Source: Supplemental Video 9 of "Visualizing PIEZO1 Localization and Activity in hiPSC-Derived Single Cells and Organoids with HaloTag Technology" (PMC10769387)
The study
The authors fused a HaloTag to the endogenous mechanosensitive ion channel PIEZO1 in human induced pluripotent stem cells (WTC-11), so that the channel can be labelled with fluorescent ligands and imaged in cells and organoids derived from them.

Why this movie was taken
To follow the position and signal of one PIEZO1-HaloTag punctum in a live endothelial cell derived from these stem cells. The label is JF646-BAPTA, a calcium-sensitive HaloTag ligand that is very dim at resting calcium and brighter when calcium near the channel rises. TIRF microscopy at 200 fps; the file appears to show only a subset of the frames. No drug treatment is stated for this movie. Left: a small field in greyscale; the green dot is the tracked centroid and the green line its accumulated path; clock in seconds (0.03 to 14.16 s), scale bar 300 nm. Right: fluorescence intensity of the punctum (camera units) against time, drawn as the movie plays. Positions and intensities are interpolated over short gaps in detection.

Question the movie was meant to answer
How do the position and the fluorescence of a single PIEZO1 punctum behave over time?

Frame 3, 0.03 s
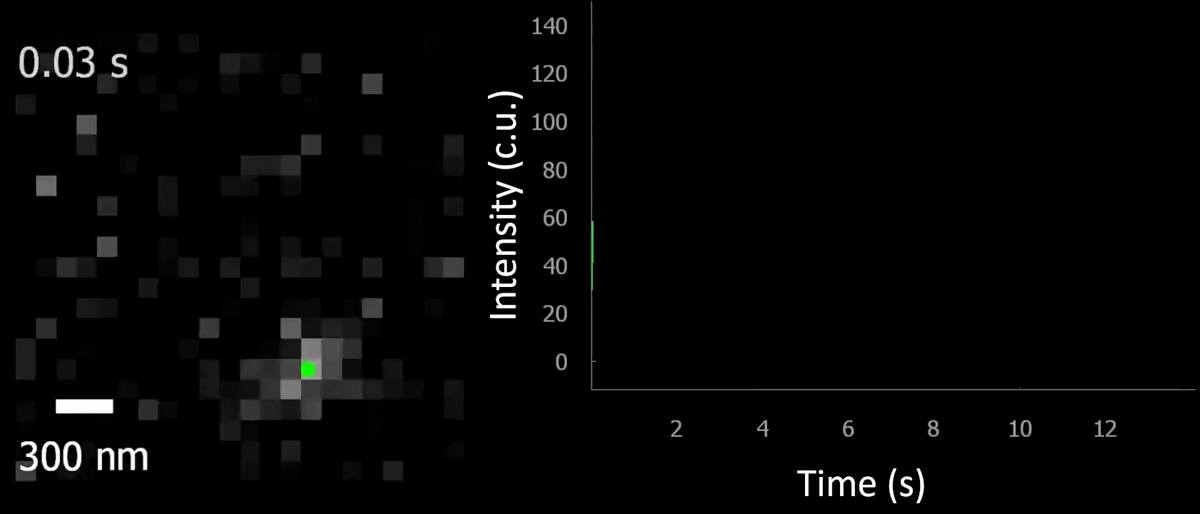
The subject is PIEZO1 in the plasma membrane of a living endothelial cell, a cell type that uses this channel to sense flow and membrane stretch. PIEZO1 is a trimer with three curved blades. From other work, membrane tension flattens the blades and opens a central pore, letting in cations including calcium, which builds up steeply within nanometres of the pore and disperses within milliseconds of closure. Each subunit can carry a HaloTag, so one channel can hold up to three JF646-BAPTA molecules that brighten in that local calcium. TIRF restricts the view to the membrane near the coverslip. The movie therefore asks two things of one punctum: does it move within the membrane, and does its calcium signal switch on and off? No stimulus is stated; in other adherent cells, PIEZO1 produces calcium flickers under the cell's own myosin-driven traction (PMC6685976), so spontaneous activity is plausible here.

At 0.03 s the punctum is detectable above a sparse, noisy background, and its first intensity values span about 30 to 60 camera units. That does not show an open pore. On another channel, JF646-BAPTA kept up to about half of its full brightness with the pore closed, and single dyes also blinked on and off with no change in calcium (PMC13192893). The spot spans a few hundred nanometres, set by diffraction, so it does not reveal whether it holds one channel or several. No path has accumulated yet, so mobility is unknown.

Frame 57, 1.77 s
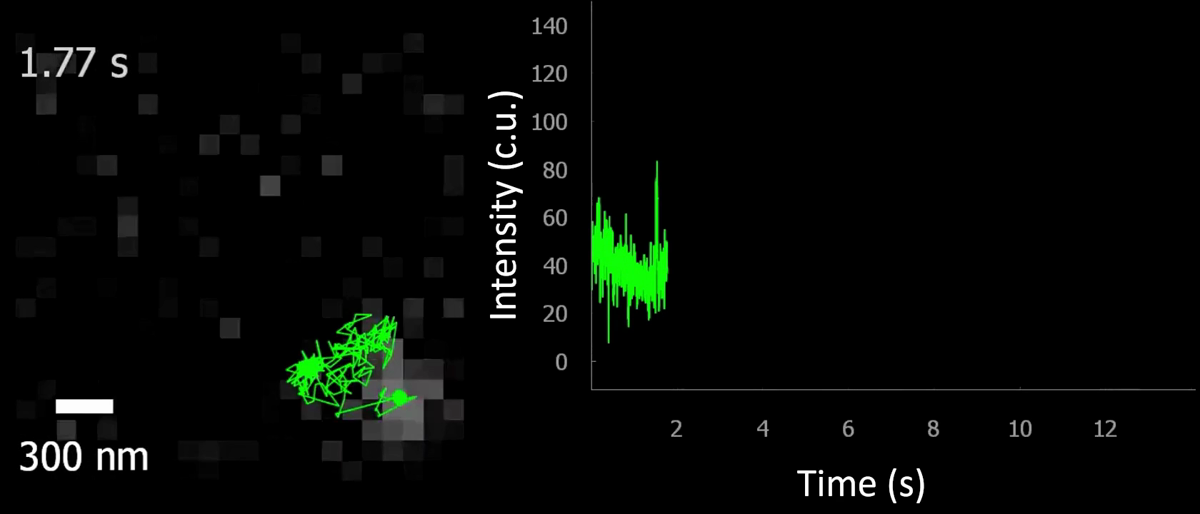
PIEZO1 is mobile here, and its movement changes character. For roughly the first 0.9 s the punctum stays within about 100-150 nm, little more than localization error would give, then wanders by an irregular, back-crossing path to about 500 nm from its start by 1.77 s, with an apparent diffusion coefficient near 0.1 µm²/s. That is lateral diffusion after a temporary hold, perhaps at a cytoskeletal tether, a binding partner or a local membrane structure, none of which is labelled. In other cells, PIEZO1 tracks mix such slow and fast states (PMC12820997).

The JF646-BAPTA signal sags from about 45-50 to 35 units by 1.5 s, without a clear step to baseline. Calcium near the channel may be falling, but bleaching or slight movement away from the coverslip would look similar. A spike to about 83 units near 1.53 s lasts a few tens of milliseconds. The punctum itself brightens then and is dim again by 1.57 s, so this is not measurement noise. A brief gating-linked calcium rise, a dye blinking on, or a neighbouring channel crossing the spot could each cause it; another punctum does appear for an instant at 1.22 s, about 1.6 µm away. The spike comes after mobility has already increased, so it did not trigger the move.

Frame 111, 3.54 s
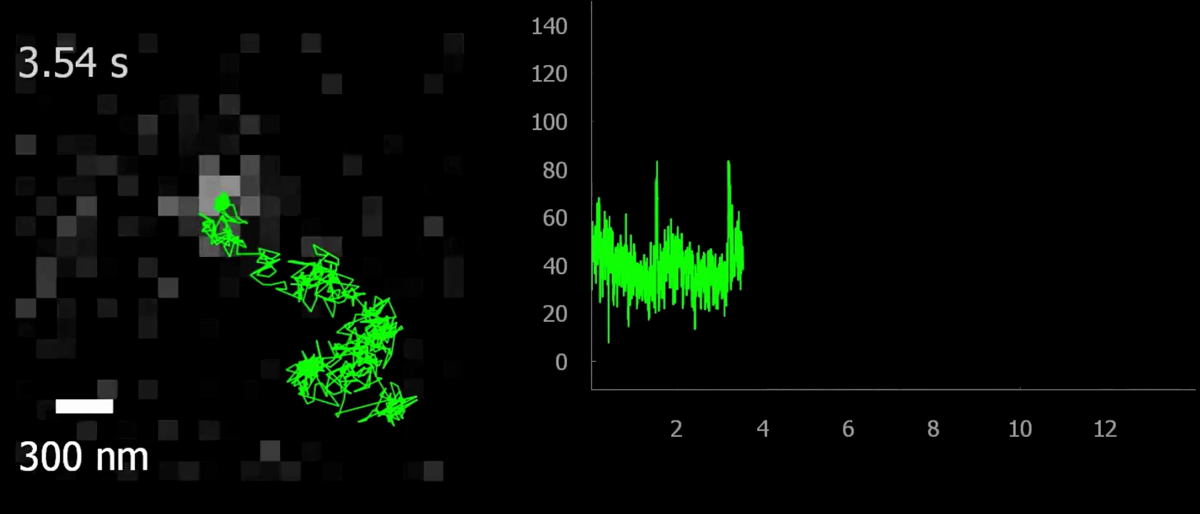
PIEZO1 travels far across the membrane by lateral diffusion. The punctum lingers within about 200 nm until roughly 2.1 s, then crosses back through membrane it had already visited and goes on to about 1.4 µm from that place by 3.54 s. Its apparent diffusion coefficient is about 0.07-0.09 µm²/s, close to the 0.067 µm²/s average reported for PIEZO1 in neural stem cells (PMC6685976). The denser patches joined by thin stretches of path could be transient confinement, but free diffusion draws such patches by chance, so they do not show barriers. The persistent overall heading could also mean membrane flow or transport; one track cannot decide.

The JF646-BAPTA signal recovers to about 45 units near 1.9 s, then slips back to about 35. Irreversible bleaching alone therefore cannot explain the earlier sag; slow changes in local calcium or in distance from the coverslip remain possible. A second spike near 3.2 s again reaches about 83 units and falls back within roughly 0.1 s, leaving the signal somewhat higher, near 45-50. The punctum visibly brightens, so the event is real, but brief calcium entry and a dye blinking on fit it equally well. This excursion began about a second before the spike, so again calcium entry did not start it.

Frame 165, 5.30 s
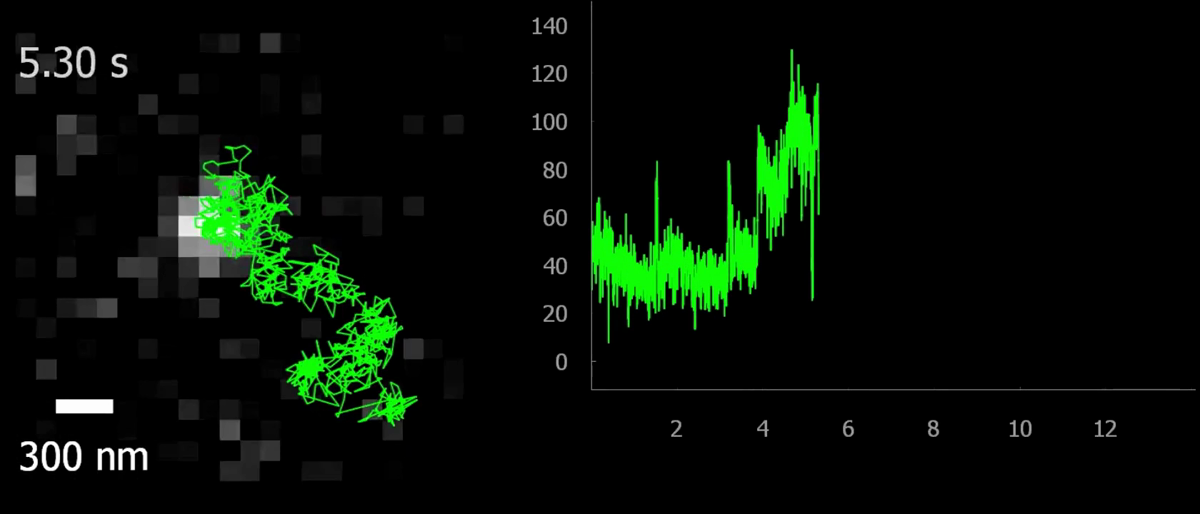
PIEZO1's punctum enters a sustained bright state, which may be prolonged calcium entry. The JF646-BAPTA signal jumps near 3.9 s, within about 30 ms, from about 45 to 80-90 units and stays high, whereas the two earlier spikes lasted only tens of milliseconds. Those spikes reached about the same level, so they may have been short visits to this state. The signal then sags to about 70 and climbs to about 100 by 4.7 s (peak near 130). Near 5.15 s the punctum itself dims momentarily to its earlier low brightness, without vanishing or being lost, and is bright again within about 30 ms. That dip could be a brief closure or a dye blinking off. No other punctum is seen approaching before the jump, so a visible second channel joining is unlikely. A second dye on the same channel leaving a dark state is a serious alternative, since JF646-BAPTA blinks this way on another channel (PMC13192893).

The bright punctum stays mobile. It doubles back by 4.13 s, returns about 550 nm by 4.73 s, then wanders within roughly 500 nm. It diffuses at about 0.09 µm²/s, as before, so the bright state does not anchor the channel, and the backtracking weakens the earlier suggestion of directed transport.

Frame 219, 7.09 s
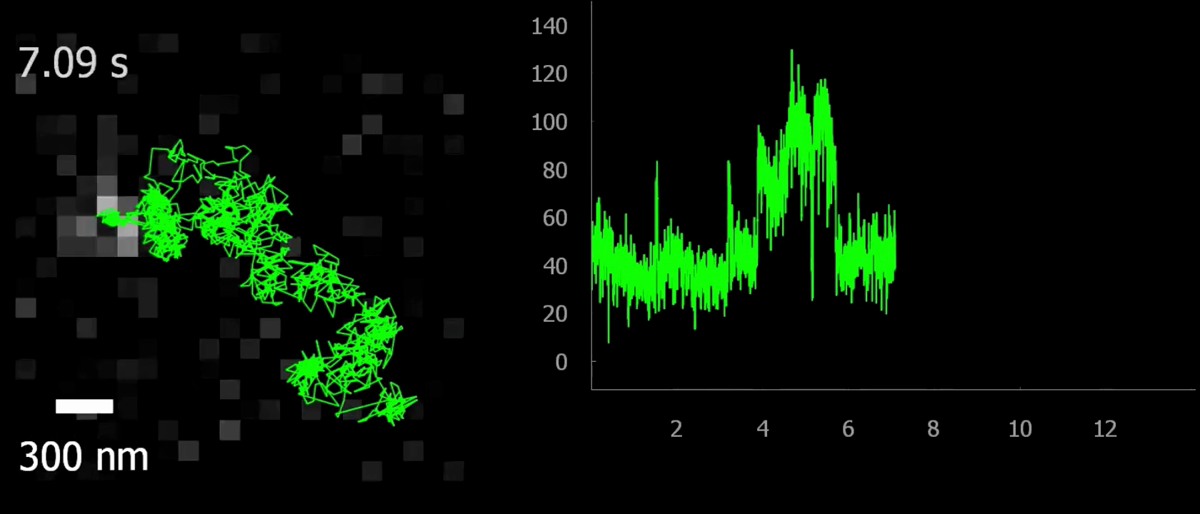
PIEZO1's bright episode ends here, either because the pore closes and local calcium disperses or because a dye goes dark. The JF646-BAPTA signal stays near 100 units until about 5.45 s, eases to about 85, then drops at about 5.7 s, within some 30 ms, to roughly 40-45 and stays there through 7.09 s. The high state therefore lasted about 1.8 s. Abrupt steps up and down fit switching better than gradual movement relative to the coverslip. They do not by themselves show gating, because reversible dye blinking on the same channel would give both steps; permanent bleaching could mimic only the fall. The low level is about two-fifths of the high one, close to the closed-to-open ratio measured for this dye on another channel (PMC13192893), so gating remains plausible. A second channel that joined and then left is less likely, since no comparably bright separate spot appears.

The channel moves about 250-300 nm while still bright, then stays within roughly 250 × 350 nm until about 6.5 s. It makes a loop about 300 nm beyond that patch, returns by 6.8 s, and shifts about 250 nm outward. The slow spell begins just before the drop and continues after it, but spells like this also occur by chance in free diffusion, so mobility shows no clear link to signal state.

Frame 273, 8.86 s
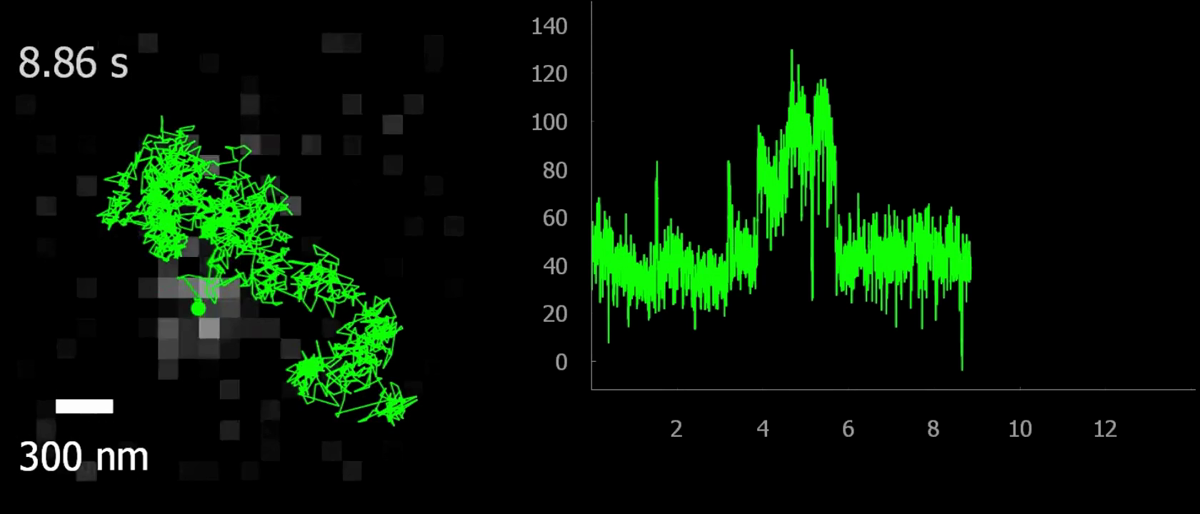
PIEZO1 stays in its low-signal state while exploring the membrane widely. The JF646-BAPTA signal holds near 45 units for about three seconds after the bright episode, close to the level just before it, which gives little sign of ongoing bleaching. Dye fluorescence with the pore closed or weak calcium entry could maintain this level, so it cannot be read as a closed channel with certainty.

The channel moves about 600 nm by 7.38 s, turns back, and spends until about 8.3 s roaming within several hundred nanometres, partly over membrane it had already visited. By 8.55 s it has crossed to another previously visited patch, then travels roughly 450 nm into new membrane by 8.86 s. Such reversals and revisits are what diffusion produces, and they argue against directed transport. Another, brighter punctum appears about 1.7 µm away at 7.45-7.58 s, so other channels do enter this small area.

The punctum goes completely dark at about 8.59-8.63 s and reappears by 8.66 s some 150-200 nm farther on, while the trace falls to about -3 units. Its path across that gap is interpolated. Full darkness and quick return are the signature of JF646-BAPTA blinking rather than pore closure, which should leave residual fluorescence (PMC13192893). Because one event removes all the signal, this low level probably comes from a single emitting dye.

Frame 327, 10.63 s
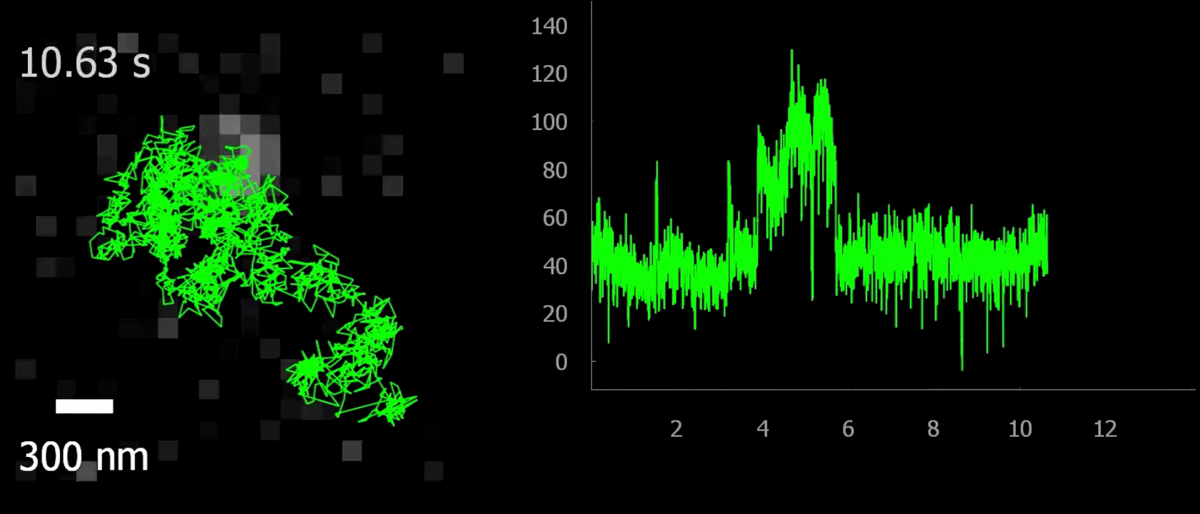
PIEZO1 stays in its low-signal state and keeps exploring the membrane. It remains until about 9.45 s within a patch roughly 300-400 nm across, in the membrane it had just entered. It then moves back into visited territory, reaches the far edge of that territory by 10.04 s, and shifts about 650 nm to another edge by 10.34 s, where it moves only about 200 nm by 10.63 s. The track thus fills in one broad region rather than continuing outward. Free diffusion at the same rate, about 0.07 µm²/s, would also retrace its steps in this way, so barriers made by the cytoskeleton or membrane are possible but not needed to explain the path.

The JF646-BAPTA signal sags to about 40 units, then returns to about 45-50 by 10.63 s, without any step toward the earlier high level. The 650 nm shift therefore happens with no sign of a large calcium rise, as expected if thermal motion rather than channel activity carries PIEZO1 along. Two more momentary dips, near 9.2 and 9.6 s, fall to about 5 units and recover at once; they fit dye blinking better than gating because the signal almost vanishes.

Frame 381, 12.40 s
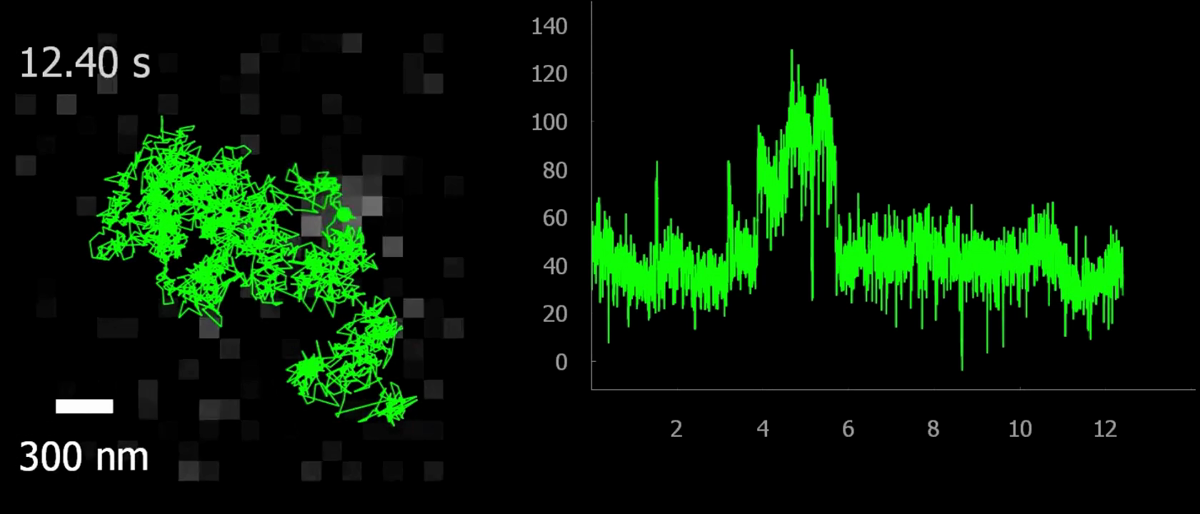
PIEZO1 remains in its low-signal state and diffuses out of the broad region it had been filling. The channel moves back about 400 nm by 10.93 s and another 300 nm by 11.21 s into the narrow stretch of membrane it crossed early in the movie. It probes new membrane beside this bridge by 11.51 s and lingers around there until about 11.80 s. By 12.11 s it has moved through more new membrane to the edge of the broad region, then shifts about 300 nm back by 12.40 s. These reversals again favour diffusion over directed transport. Another punctum lights up for an instant near 12.13 s, only about half a micrometre away, so neighbouring channels could at times be confused with the tracked one.

The JF646-BAPTA signal slides from about 45-50 to 30 units between roughly 10.8 and 11.3 s, then recovers to about 40 by 12.4 s. The punctum also goes dark for an instant at 11.05 s, probably a dye blink. Recovery argues against permanent bleaching, and the gradual slope is unlike the abrupt end of the bright episode. The signal was also low, near 35, during the earlier crossing of this bridge, so the membrane there may lie slightly farther from the coverslip. It was equally low elsewhere at about 1-1.4 s, however, so the link with place is weak; lower local calcium remains possible.

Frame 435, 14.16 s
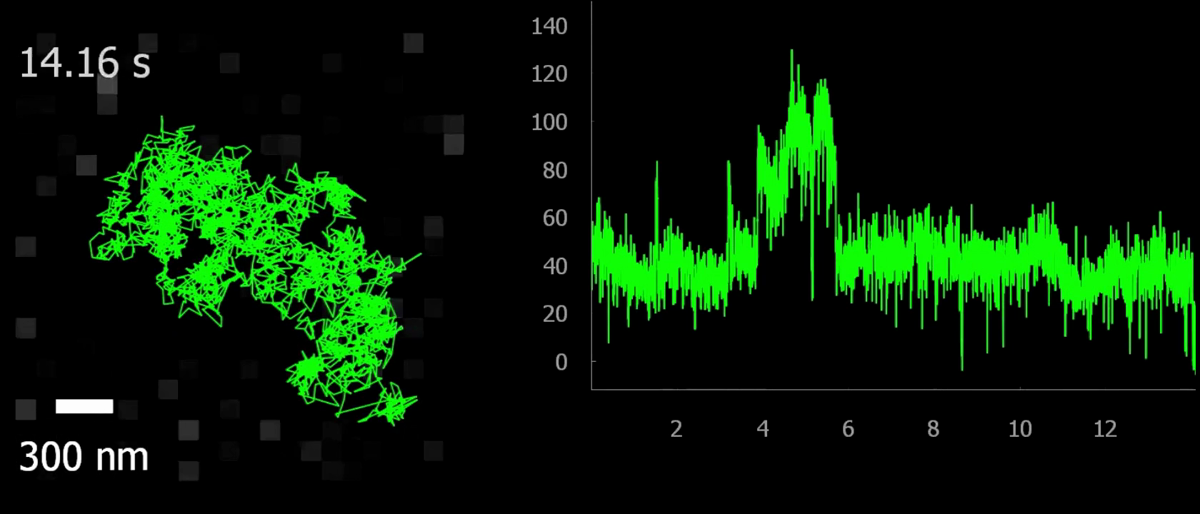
PIEZO1 diffuses back into membrane it occupied in the first seconds, then its signal disappears. The channel moves through the broad region until about 13.0 s, covers roughly half a micrometre into the early territory by 13.3 s, and shifts about 400 nm to that territory's outer edge by 13.6 s. Such a return, about 10 s after it left, is strong evidence against sustained one-way transport and is what diffusion over an area this size would allow.

The JF646-BAPTA signal fluctuates around 35-40 units and does not step back to the earlier high level, but it now cuts out repeatedly: the punctum is dark for an instant near 12.79 s and again at 13.84-13.88 s. It relights at 13.91 s, about 200 nm away, stays visible to 14.01 s, and is dark from 14.04 s to the end, with the trace near zero, so any position marked after that is not a seen molecule. Short losses to background with recovery fit JF646-BAPTA blinking. The final one could be another blink, bleaching, or movement away from the coverslip. A closed pore alone probably would not remove all the signal, because the dye keeps some fluorescence without nearby calcium entry (PMC13192893). The final dark spell lasts only about 0.1 s before the movie stops, too short to tell.

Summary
PIEZO1 is a trimeric channel that, from other work, opens under membrane tension and admits calcium. Here JF646-BAPTA on the channel reports calcium close to the pore, but the dye also blinks. The punctum is held within about 100-150 nm until 0.9 s, then diffuses at about 0.07-0.12 µm²/s for most of the movie, reaching about 1.4 µm from its position at 2 s by 3.54 s. Its signal stays near 35-50 units apart from brief spikes to about 83 at 1.53 and 3.2 s. At 3.9 s the signal jumps and stays mostly at 70-100 units until it drops at 5.7 s, either sustained calcium entry or a second dye lit for that time. The channel keeps moving during this episode and afterwards explores a broad region at low signal. It leaves that region around 11 s, returns to its edge, and by 13.3 s is back in membrane it occupied in the first seconds. The punctum goes fully dark for instants near 8.6, 11.05, 12.8 and 13.85 s, relights each time, and is dark from 14.04 s to the end.

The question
The movie answers the question clearly for behaviour and only partly for mechanism. PIEZO1 is mobile: after the initial hold, its mean-squared displacement grows in proportion to time, and its patches, reversals and revisits are no stronger than free diffusion at the same rate would give, so neither directed transport nor confinement is needed. Its fluorescence is not constant: there are brief spikes, one reversible high episode of about 1.8 s, and short complete losses. Movement is similar in both signal states. The movie does not prove channel gating. A later study of JF646-BAPTA on Orai1 found that it blinks to a fully dark state on similar time scales, and argued that flickers to zero reported for PIEZO1-HaloTag may be blinking (PMC13192893). There is no calcium-insensitive reference, blocker or stimulus here, the number of channels and active dyes is unknown, and the track bridges dark gaps while other puncta sometimes appear nearby. One track cannot establish typical behaviour.

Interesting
1. The high episode has at least two levels, about 70-80 and then about 100 units, above a floor near 40, whereas the short losses go to zero. The floor could be one emitting dye and the episode additional dyes lighting up, or the floor could be the closed-pore level and the episode an opening; the ratio of about 2.4 fits the dye's range on Orai1. Confidence is low. A calcium-insensitive JF646 HaloTag ligand, and a blocker or removal of external calcium, would separate these.

2. The signal is low, about 30-35 units, on both passes through the narrow bridge of membrane, at roughly 2-3 and 11 s. The membrane there may lie farther from the coverslip, or local calcium may be lower. Confidence is low, with only two passes and an equally low signal elsewhere at about 1-1.4 s. A membrane dye imaged in TIRF alongside the channel would test it.

3. PIEZO1 is nearly immobile for 0.9 s and then released, with no signal step at release. In other cells PIEZO1 tracks switch between slow and fast states, and cholesterol depletion makes mobile tracks more common (PMC12820997). Confidence is high for this hold and low for its cause. Imaging actin and adhesions beside many tracks, and disrupting actin or depleting cholesterol, would test it.

